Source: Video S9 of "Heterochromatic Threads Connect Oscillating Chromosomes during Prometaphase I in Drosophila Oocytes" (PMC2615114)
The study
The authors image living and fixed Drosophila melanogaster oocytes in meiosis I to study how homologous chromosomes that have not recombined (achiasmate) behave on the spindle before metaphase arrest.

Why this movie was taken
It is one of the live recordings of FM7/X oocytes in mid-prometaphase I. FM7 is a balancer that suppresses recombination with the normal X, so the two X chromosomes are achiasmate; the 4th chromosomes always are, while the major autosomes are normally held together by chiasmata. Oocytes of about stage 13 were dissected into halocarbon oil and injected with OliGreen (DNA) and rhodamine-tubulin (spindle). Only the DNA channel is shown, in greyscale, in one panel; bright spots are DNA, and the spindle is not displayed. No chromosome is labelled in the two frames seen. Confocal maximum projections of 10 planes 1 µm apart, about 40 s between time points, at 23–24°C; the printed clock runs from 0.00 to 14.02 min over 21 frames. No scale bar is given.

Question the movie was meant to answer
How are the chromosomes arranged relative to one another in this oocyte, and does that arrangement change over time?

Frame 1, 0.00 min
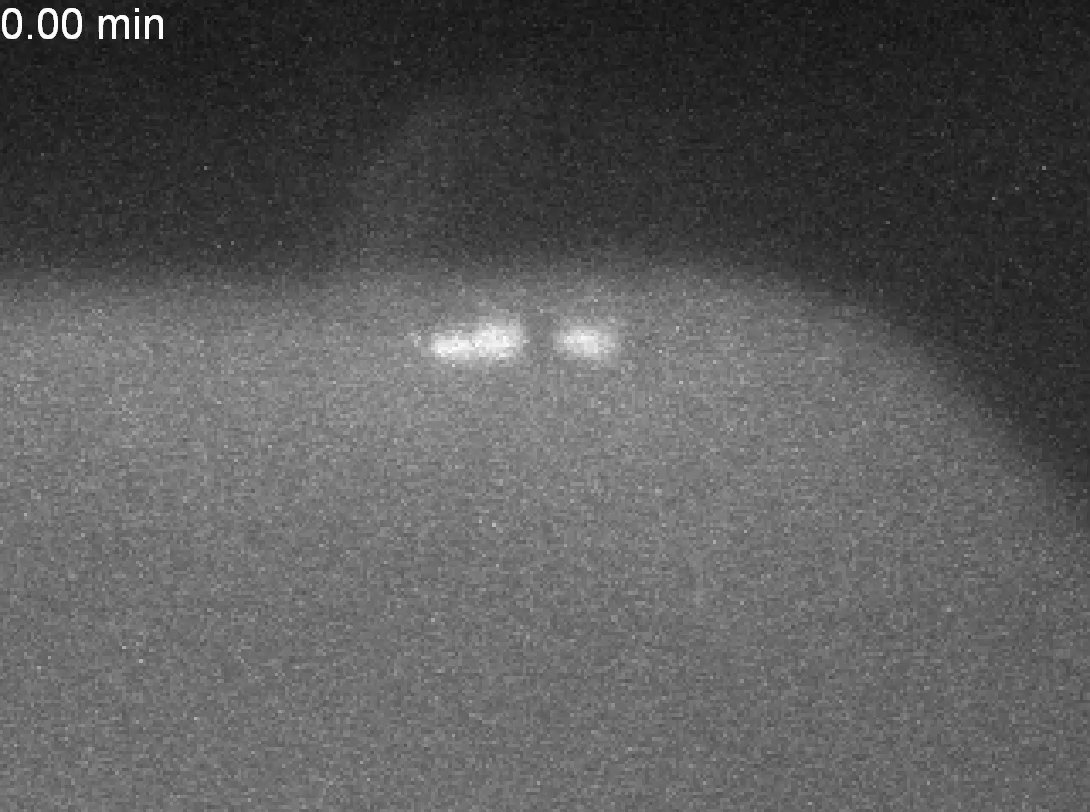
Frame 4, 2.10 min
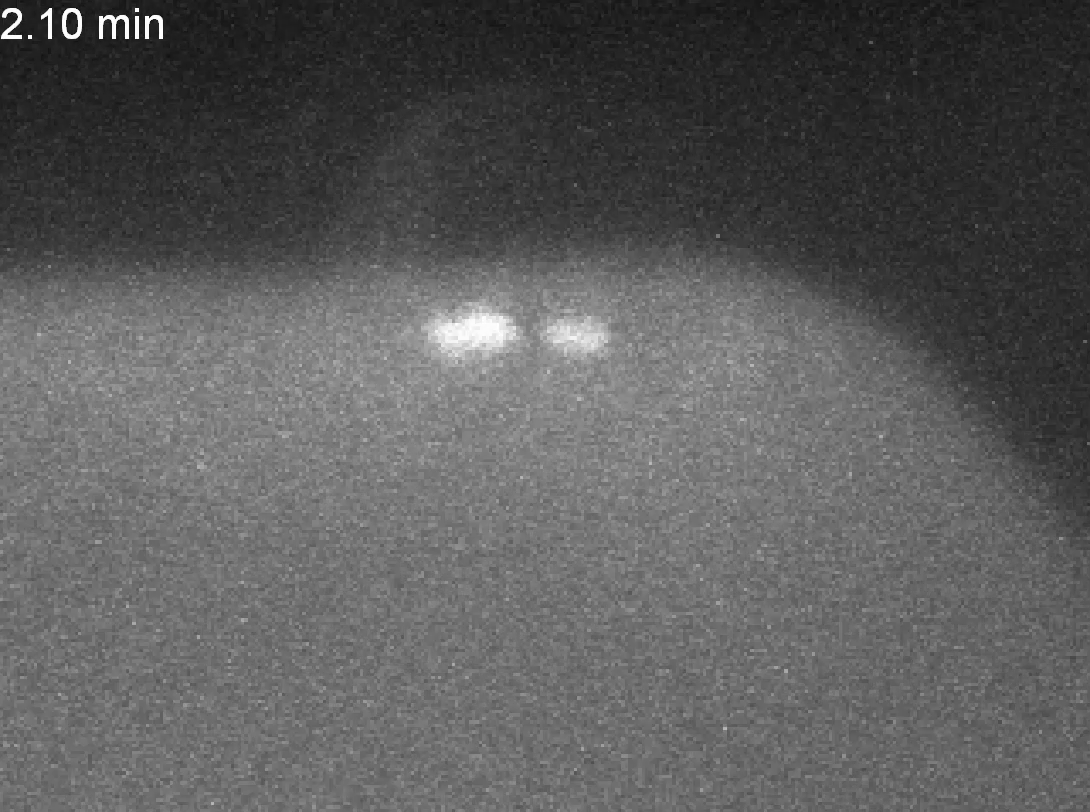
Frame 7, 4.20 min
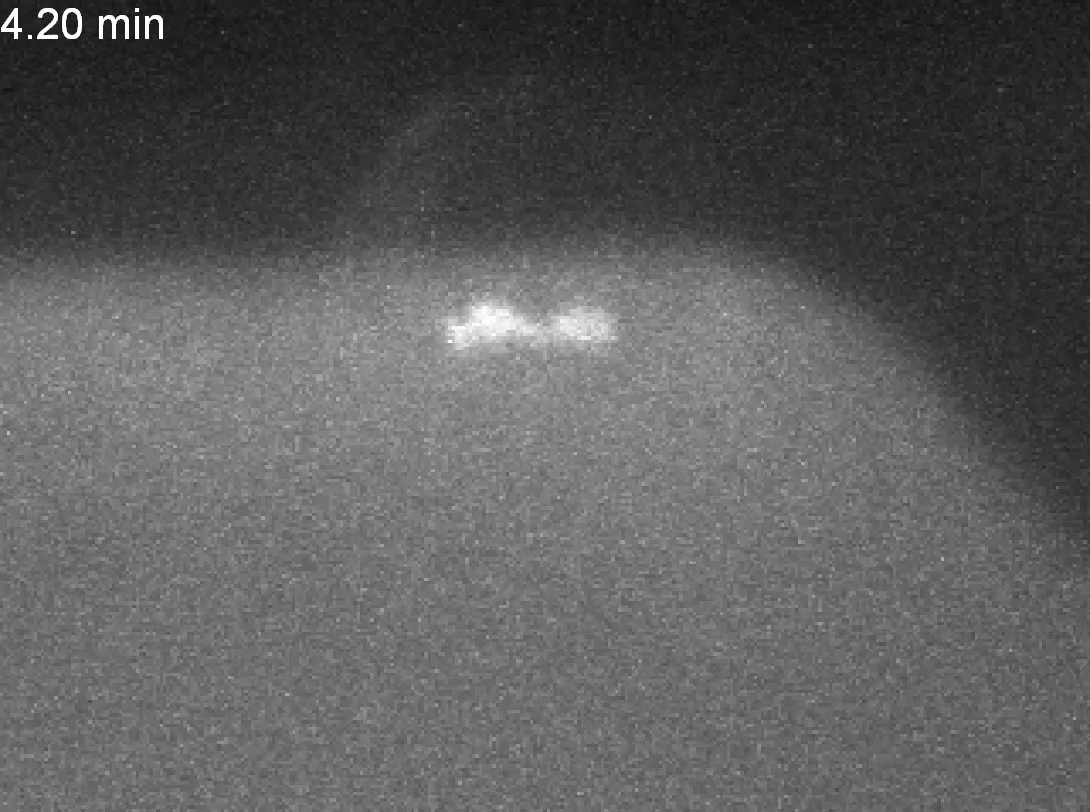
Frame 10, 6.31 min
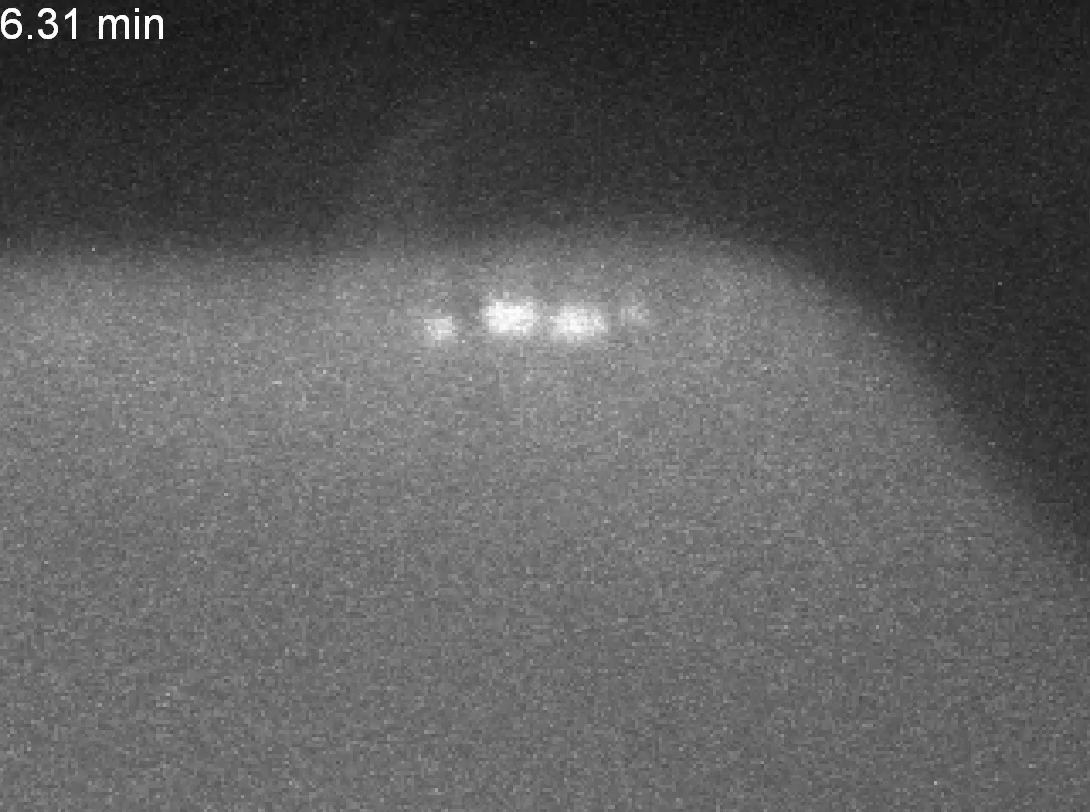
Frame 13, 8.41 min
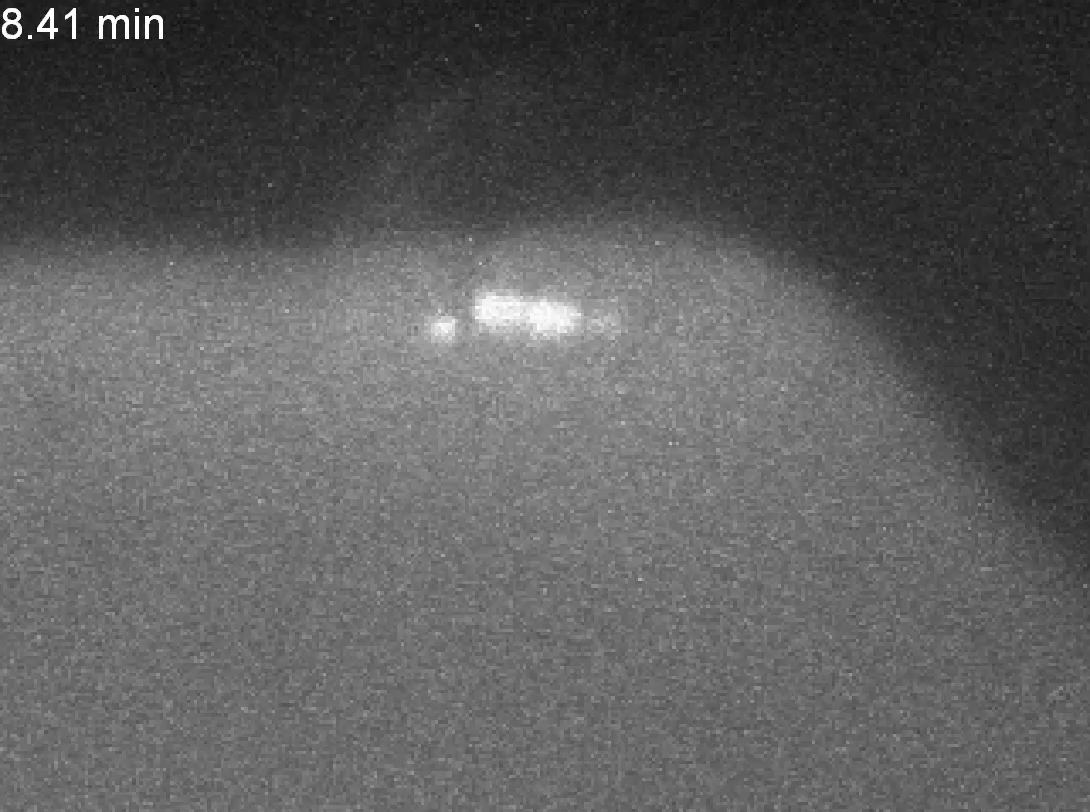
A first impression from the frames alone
The compact mass extends in both directions in the same step, as if one partner pair came apart toward opposite poles. Seen: the mass is a single compact body at 3.50 min. At 4.20 min it has both an outer lobe and an inner bridge, and by 5.61 min the outer lobe is a separate small body. Inference: if the mass held both X chromosomes, the coincidence suggests one event in which one X gains attachment to the far pole while the other stays with the near pole. Opposed forces on partners still linked by heterochromatin could produce this. Two unrelated movements sampled in one interval are also possible.

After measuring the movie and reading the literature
Paired X chromosomes part; one crosses the spindle
In this one fly egg cell, DNA worth about one X chromosome crosses from one side of the spindle to the other, as the authors reported, but the movie does not show that its partner set off in the opposite direction at the same moment.

The claim that both partners set off in the same step fails the one test available. In the single event measured (one oocyte), the outer edge does not move away from the spindle centre when the bridge appears. It lies 102, 100, 111 and 125 px out in frames 6-9, and two other thresholds agree. Outward motion follows one to two frames later. The centre is known only to 4-11 px and frames are 40 s apart, so a common trigger cannot be excluded. The tests that would decide it, an X or kinetochore tag, faster frames and more events, cannot be run here.

The separation itself is seen. The left mass is compact at 3.50 min; at 4.20 min DNA bridges the midzone (ridge minimum 194, background 142; 142 in the frame before) and by 5.61 min an outer body stands alone. There is no drift or splice at these frames.

The DNA budget suggests what moved. The left share falls from 0.676 to 0.559, and the fall stays within 0.099-0.134 when the window and split are changed. One X should be about 0.119. The leftover body, 0.13-0.18, resembles the lone X of Video S12, 0.135-0.157. Against a neat fit, the absolute left shares exceed expectation before and after, and the faint right outer body is too small for an X. That an X crossed is therefore an inference, agreeing with the authors.

The first reader also missed that an outer lobe was present at 0-1.4 min, as far out as later, and then drew in. The later extension is a return.

Of five other movies opened, S8 is the same oocyte. An X crossing is seen in two of the four independent oocytes, S7 and S12, both as rejoining. S6 is too blurred to time each partner, and in S3 the Xs leave from opposite sides. The timing claim has no repeat.

The paper reports the event: associated Xs dissociated and one moved across, citing Videos S8 and S9. It proposes reattachment, polar ejection force and thread tension, and a commentary repeats the tension idea. Figures 2, 3, 4, 9, S1 and S2 show other oocytes or a model, and none times this separation. What remains beyond the paper is a DNA measurement supporting its assignment and a timing result, from one oocyte, that leans against simultaneous departure. Cause and mechanism are untested.

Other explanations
1. Sequential movements: one X crosses, then the other resumes poleward motion. FOR: edge lags the bridge by one to two frames, and had been that far out in f1-f3. AGAINST: 40 s sampling, one event, 4-11 px centre error; the notch is in f7. 0.6.
2. One coordinated release, opposed forces on linked partners (first reader). FOR: bridge and notch share f7. AGAINST: no net outward gain in f7 at any of three thresholds; no kinetochore or thread marker. 0.15.
3. The main mass shifts right and uncovers a stationary lobe. FOR: outer edge steady in f6-f7 while the left centroid goes from 481 to 488. AGAINST: part of that centroid shift is the bridge itself. 0.4 as a contributor to the notch; compatible with 1.
4. The outer left body is a 4th chromosome. FOR: nothing measured; 4ths do sit polewards of Xs. AGAINST: share about ten times a 4th. 0.05.
5. Stretched autosome arm and not an X. FOR: autosomes slip in 11 of 16 such oocytes. AGAINST: the X-sized transfer lasts. 0.1.
6. Drift, focus or splice artefact. FOR: single-frame bridge. AGAINST; the new arrangement lasts. 0.03.

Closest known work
Nearest, opened: PMC2615114 (source). Same oocyte, same event, same assignment, and tension and reattachment proposed; left over are only the relative timing of the two partners and the DNA-share measurement. PMC2631148 (commentary, opened): same data, threads let one homolog oppose the other; no timing. Abstract only, not opened: PMC4207608 (Top2 needed to separate heterochromatic regions), PMC7202005 (dot-chromosome separation distances across species), PMC4608789 (lateral and end-on attachments in Drosophila oocytes); their abstracts do not describe this event.

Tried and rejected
Splice or drift artefact: rejected. Outer left body as a 4th: rejected on share. DNA-share rows for frames 15 and 16 used a misplaced valley (0.85, 0.82) and were ignored. S6 as a repeat: three touching masses of about 0.36/0.36/0.28 do not isolate an X. S3 frames 46-61 as a timing test: the Xs are already on opposite sides as they clear the mass within a few frames of each other, so it is not a same-side pair coming apart. S12 frames 1-3 gave bad profiles and were not used. Not run, because the data do not exist here: X or kinetochore tag, faster sampling, more same-side separations.

